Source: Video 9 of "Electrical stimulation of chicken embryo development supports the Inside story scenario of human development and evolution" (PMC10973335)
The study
The author gives brief electric pulses to the head of living chicken embryos at about day 3 of development (stages HH 18–20), taken out of the egg with the amniotic sac torn open to expose the head, and films the tissue movements that follow.

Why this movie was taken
It is one of two examples filmed after a relatively strong pulse (0.15 V according to the figure legend; pulses generally lasted 1 s), applied through paired electrodes brought close to the midbrain. Single panel, live greyscale imaging without any stain or fluorescent marker, 4X, total time 50 min over 64 frames; no clock or scale bar is visible in the frames supplied. Labels on the opening frame: bv, brain vesicle; v with arrow, vein; e, eye; nv, nasal vesicle; map, mandibular primordium. The moment of the pulse relative to the first frame is not stated.

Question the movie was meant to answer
After the pulse, do the brain vesicle, the vein and the orientation of the head change over time, and if so how and when?

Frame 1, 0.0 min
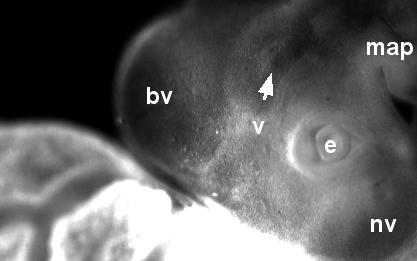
The day-3 chick head is still a soft, pressurised epithelial structure. Its brain vesicles, probably the midbrain here, are chambers of neuroepithelium filled with embryonic cerebrospinal fluid. In chick embryos generally, fluid pressure holds these walls outward against tension in the actin-myosin cytoskeleton, while the beating heart keeps the surrounding head veins filled. Loose mesenchyme and surface ectoderm link brain, eye and face, so a shape change in one part can pull on the others.

The experiment asks whether a brief, relatively strong pulse near the midbrain disturbs this balance. Possible routes include calcium-triggered contraction of epithelium or vessel wall, fluid loss, altered blood flow or direct membrane damage; bending of the whole head could also be passive settling of an embryo with an opened amnion.

At present the vesicle looks inflated, with a smooth, domed wall around a dark, probably fluid-filled interior. The eye has a lens within its optic cup, and the mandibular primordium is a distinct bulge, fitting HH 18–20. The vein is a dark, diffuse band behind the eye, its contrast probably from blood. Beside the head, another tissue, probably extraembryonic membrane, carries dark branching channels that look like vessels. One frame cannot show flow, or whether the pulse has already been given.

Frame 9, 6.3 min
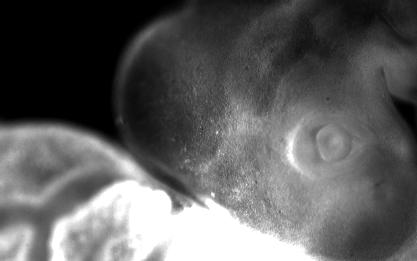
The head holds its shape between the labelled view and this one, but the interval tests little. The opening view is one still held until about 5.6 min, so this is the first new picture rather than six minutes of watched behaviour. The brain vesicle stays domed against its surroundings, and the eye, the cleft beside the mandibular primordium and the vessel-bearing tissue next to the head keep their positions. Neither collapse of the vesicle nor turning of the head is visible yet. If a pulse has already been given, it has not left a large, lasting contraction or fluid loss here. If it has not, this is simply the resting baseline, and too short a one to show whether the opened amnion makes the head settle.

The vein still runs as a dark band behind the eye, now seen without the labels over it. It looks slightly more distinct, and the vesicle interior a little darker, but such small shading differences could come from focus or lighting and do not establish a change in blood filling. Two still frames also cannot show whether blood is flowing.

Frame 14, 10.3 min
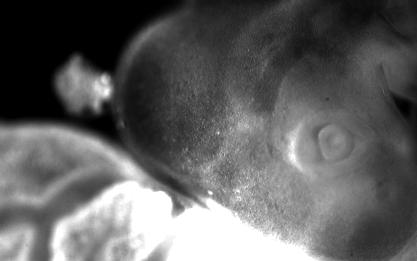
The head still shows no clear response. The brain vesicle stays domed and its outer wall keeps its curve, so the balance between fluid pressure inside and tension in the neuroepithelium appears to hold. The eye and vessel-bearing tissue also stay almost in place, giving no sign of head turning.

The ragged clump now beside the vesicle did not come out of it: it drifted in from outside after about 8 min and came to rest close to the wall by 9.5 min. It is probably loose tissue, membrane or yolk carried by the fluid, so it is not evidence of rupture or leakage, and the wall does not visibly dent beside it.

The border between the vein's dark band and the tissue around the eye has gradually sharpened, while the cleft near the mandibular primordium looks slightly narrower. A slight tilt of the head, a small change in blood filling or focus drift could explain this; none is established yet.

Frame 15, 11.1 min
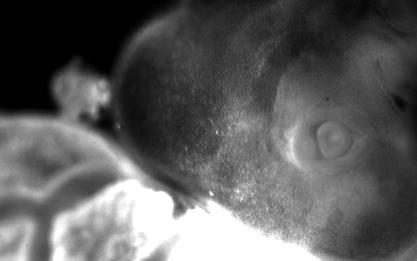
The head shifts abruptly, within one frame step, after minutes of near stillness. The face and trunk side move toward the mandibular side while the vesicle wall edges outward, a turn of about 1.5° where earlier steps amounted to about 0.1°. The sense is that of head flexion, the face swinging toward the chest. The dark cleft beside the mandibular primordium shrinks in the same step from an open wedge to a small gap, and the lens moves slightly toward the vein, while the bright surface specks over the vesicle move least.

The neighbouring vessel-bearing membrane jumps too, by a different amount, and its edge now meets or overlaps the ragged clump, so a simple shift of the whole dish does not explain the step. The skin also dims by about an eighth at once. The step could therefore mark the pulse, or handling and refocusing around it. No electrode is visible, and a spontaneous movement of the embryo is also possible.

The vein's border with the eye region is crisper and its band darker. The change comes with the same step, so focus or viewing angle could account for it, and it shows no flow. The vesicle wall stays domed, so there is no sign of fluid loss.

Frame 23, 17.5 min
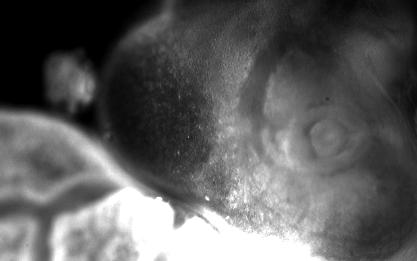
The head is now flexing slowly as a unit, and it looks slightly enlarged. The brain vesicle's outer wall advances steadily away from the face, somewhat faster after about 14 min, and the loose clump beside it retreats, probably pushed by the wall or displaced fluid. Over the head as a whole the surface turns about 3° further in the same sense as before, carrying the face toward the mandibular primordium, and the cleft between them is almost hidden. This suits turning of the whole head better than a facial compression on its own.

Vein and eye shift the same way as the wall, the eye less, while the neighbouring membrane's vessels hardly move. Landmarks on the head also spread apart by about 3%, and the dark interior is more sharply bounded on the eye side. Unequal shifts suit some roll or tilt, but the spreading also fits dilation of the head; collapse is not supported.

The vein has become a distinct curved band without a clear change in width, probably through reorientation or refocusing; more blood is possible. The slow, continuous pace does not resemble a brief twitch. Rising blood or brain-fluid pressure, sustained tissue tension and passive settling could each produce it, and the heart is not in view to tell them apart.

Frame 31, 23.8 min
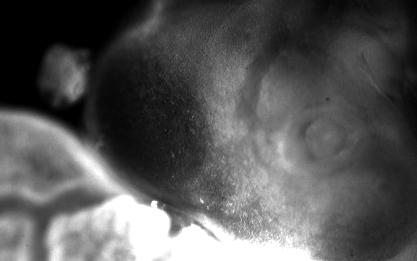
The head reaches its most flexed position in this interval. It turns another 1.5° or so until about 21 min and then holds, with the cleft beside the mandibular primordium closed. The brain vesicle's outer wall nevertheless keeps advancing as fast as before, by roughly half a lens width, and the loose clump retreats ahead of it.

The eye-side boundary of the dark interior and the lens move the same way by only about a third as much. The vesicle is therefore not simply being carried along: its visible interior widens, and skin landmarks across the head have spread apart by about 4–5% since 11 min. Dilation explains this directly. Roll that exposes more of the cavity could add to it, and the broader pale rim of the wall fits more neuroepithelium seen edge-on. The neighbouring membrane gives way only a little, probably pushed by the head or fluid.

The narrow slit on the face runs from the closed cleft and marks the boundary of the mandibular primordium.

The vein has narrowed by about a quarter while keeping its contrast. Less blood in it, constriction or a changed angle could do this. Steady motion without collapse still fits rising internal pressure, sustained tissue tension or passive settling; none is proven.

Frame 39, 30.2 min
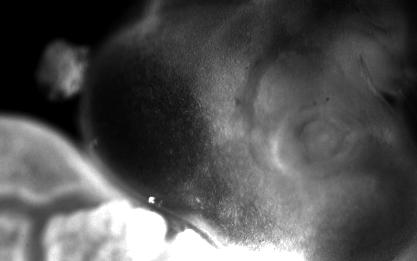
The head has begun to turn back. Marks on the brain vesicle that had been sliding toward the forebrain now move toward the hindbrain, and the slit beside the mandibular primordium moves away from the trunk toward the eye and nasal side. The reversal so far is only about 1°, but it is shared by vesicle and face, and the cleft beside the mandibular primordium reopens as a dark gap along its slit. Extension of the head after flexion would do this.

The vesicle does not shrink as the head turns back. Its domed outer wall still advances, much more slowly than before, and now almost meets the loose clump. The lens shifts about as far in the same direction, and the eye-side boundary of the dark interior shifts slightly less, so vesicle and eye are now mainly carried together and little further widening is needed. The clump slides along the wall more than it retreats, while the neighbouring membrane sinks away slightly, probably because the head or displaced fluid presses on it.

The vein persists as a curved band, slightly narrower again, but changing focus prevents that from establishing constriction or altered blood filling. Partial return suits elastic recoil, falling internal pressure or retracting tissue tension better than settling that only continues in one direction.

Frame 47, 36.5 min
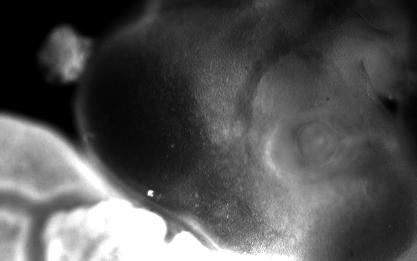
The head continues to turn back, by almost another 2°, and the eye now takes fuller part. The lens and the pale arc beside it shift toward the vesicle by slightly more than the vesicle's outer wall advances, so little further swelling is needed here. The vesicle stays domed and is probably being carried mostly intact.

Marks on the vesicle's surface and near its wall travel toward the hindbrain and the loose clump, while the facial slit moves the opposite way and the cleft beside the mandibular primordium opens wider. Opposite motion on the two sides shows the head rotating within the viewing plane, in the sense of extension. The clump slides farther along the wall than the marks do, so displaced fluid may be helping to carry it.

The vein barely shifts, but its dark curve can be followed farther over the eye toward the face. Behind the eye the band is thinner, about half its width at 17.5 min. Changed viewing angle or focus could contribute to both changes, and reduced filling or constriction is possible. Such coordinated motion fits whole-head tension or a pressure change better than contraction confined to the vesicle.

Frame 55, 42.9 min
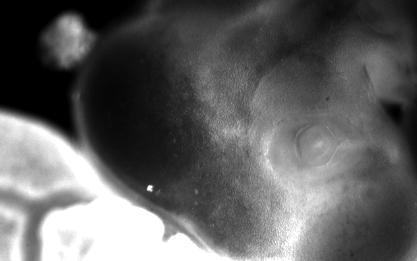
The head is still turning back toward its earlier orientation, now more slowly, at a little over 1° in six minutes. The brain vesicle remains domed. Its outer wall moves out only slightly, the pale tissue on its eye side encroaches on the dark interior, and the pale arc beside the lens shifts a little the same way. That pattern fits a vesicle carried with the head rather than swelling further. The bright speck on the vesicle moves toward the hindbrain while the facial slit and the lens move the other way, so the in-plane rotation continues.

The vein has faded most: its dark curve behind the eye loses about half its contrast, narrows slightly, and its lower stretch is now barely distinguishable. Constriction or lower blood filling is possible, but the lens outline and skin texture sharpen too, so focus nearer the surface could hide a deeper vessel.

A small mark on the vesicle wall moves toward the clump, quickly at first, then after a pause. It outruns both the clump's retreat and the bright speck, so it is probably loose material or a changing stretch of wall and is less reliable than the speck. A partial return without any collapse of the vesicle fits recoil, altered pressure or tissue tension; the movie does not separate them.

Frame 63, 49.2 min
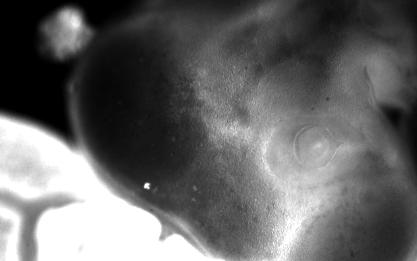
The head is still turning back, but only slightly, while the brain vesicle's outer wall goes on advancing. The wall moves gradually again, a little more so in the last minutes, so the earlier slowing was not an arrest. A bright speck on its surface moves about half as far, while the lens and the pale tissue on the eye side barely move. The distance from wall to lens therefore grows again even as the head extends by less than 1°. Roll of a mostly intact dome would produce that gradient, and renewed slight swelling is equally possible; collapse has no support.

The neighbouring membrane and its branching vessels give way, probably pressed by the head or displaced fluid.

The vein becomes harder to follow: its crisp border beside the eye dissolves gradually, leaving a patchy dark remnant, while the lens outline stays sharp. Reduced blood filling or constriction is possible, but tilt or a depth change could also hide it.

Overall, orientation changes in two directions: flexion from about 11 min to just over 20 min, then a slow return of roughly two thirds of that turn. Without the pulse time or an unstimulated control, the movie cannot say what drove either phase.

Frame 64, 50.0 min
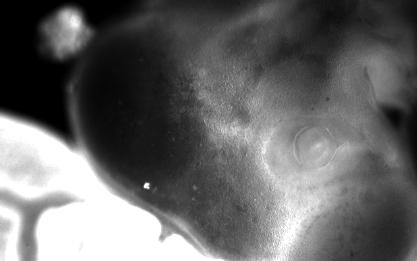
The head has not visibly changed in this last minute or so. The brain vesicle stays domed with its outer wall in place, and the bright surface speck, lens and facial slit hold position to within the small shifts between neighbouring frames. That is expected for a return this slow, so it does not show that the movement has ended. The neighbouring membrane lifts very slightly at its far edge, too little to count as recoil.

The vein remains only a patchy dark remnant behind the eye, without recovering its earlier curve, so whatever hides it, whether tilt, depth or reduced blood filling, persists.

The movie therefore ends with the head turned most of the way back from its flexed position, the cleft beside the mandibular primordium open again, the vesicle intact with its wall still far out, and the vein less visible. The head's angle has largely recovered while the vesicle's outline has not, so the two are not rigidly tied to each other. Whether the pulse caused any of this cannot be decided here.

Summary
The day-3 chick head is a soft assembly of neuroepithelial chambers, eye and facial primordia, linked by mesenchyme and surface ectoderm. In early chick embryos, raising or lowering lumen pressure inflates or collapses the brain [PMC7618325]. The opening view is a held still, so the baseline is only the few minutes up to 10.3 min, when little changed. One abrupt step then occurred by 11.1 min, in head and membrane together, with dimming; it could mark the pulse or handling. From there the head flexed, turning about 6° by 21–24 min and closing the cleft beside the mandibular primordium. The vesicle's wall advanced by about one lens width and head landmarks spread by about 5%. From the middle of the movie the head turned back, leaving about 2° by 50 min, and the cleft reopened. The vesicle stayed domed and its wall kept edging outward. The vein was a distinct band until about 17 min, narrowed to about half by 36 min and faded to a patchy remnant by 49 min. Dilation with flexion, followed by partial extension, explains most of this; some roll is likely too.

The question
Partly answered. Head orientation changes in two phases: flexion from 11.1 to 23.8 min, then a slow partial return through 42.9 to 50.0 min. The brain vesicle looks larger: its wall moves away from the lens and its dark interior widens by about a sixth between 12.7 and 23.8 min, without later shrinking. Dilation fits, but roll cannot be excluded as a contributor. The author's legend describes this movie as brain dilation and head flexure as heart tone rises. The first phase agrees; heart rate and pressure are not visible. The labelled vein does not measurably widen after 11 min; it narrows and fades, with focus, depth and filling confounded. With no stated pulse time or unstimulated run of this embryo, the pulse cannot be shown to be the cause. The author's Video 19 legend also reports spontaneous head movement after handling alone.

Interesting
1. The head reverses its turn while the vesicle stays expanded. The eye region returns almost to its starting angle, but the vesicle side keeps about 3°. Flexion and dilation may therefore be separable. I am confident of the reversal, less so of its cause. Three-dimensional tracking of surface beads with cavity pressure recording would test it.

2. The vesicle wall separates from the lens mostly between 11 and 24 min, and slightly again after 43 min. Dilation, roll or stretching of the intervening tissue could contribute; I am moderately confident that dilation does. Optical coherence tomography in pulsed and sham embryos would separate these.

3. The vein starts to narrow between 17 and 24 min, before or as the turn reverses, and later fades while the lens outline stays sharp. Falling blood filling could link the two; my confidence is low. Fluorescent plasma tracer with heart-rate recording and fast confocal imaging could test the order.

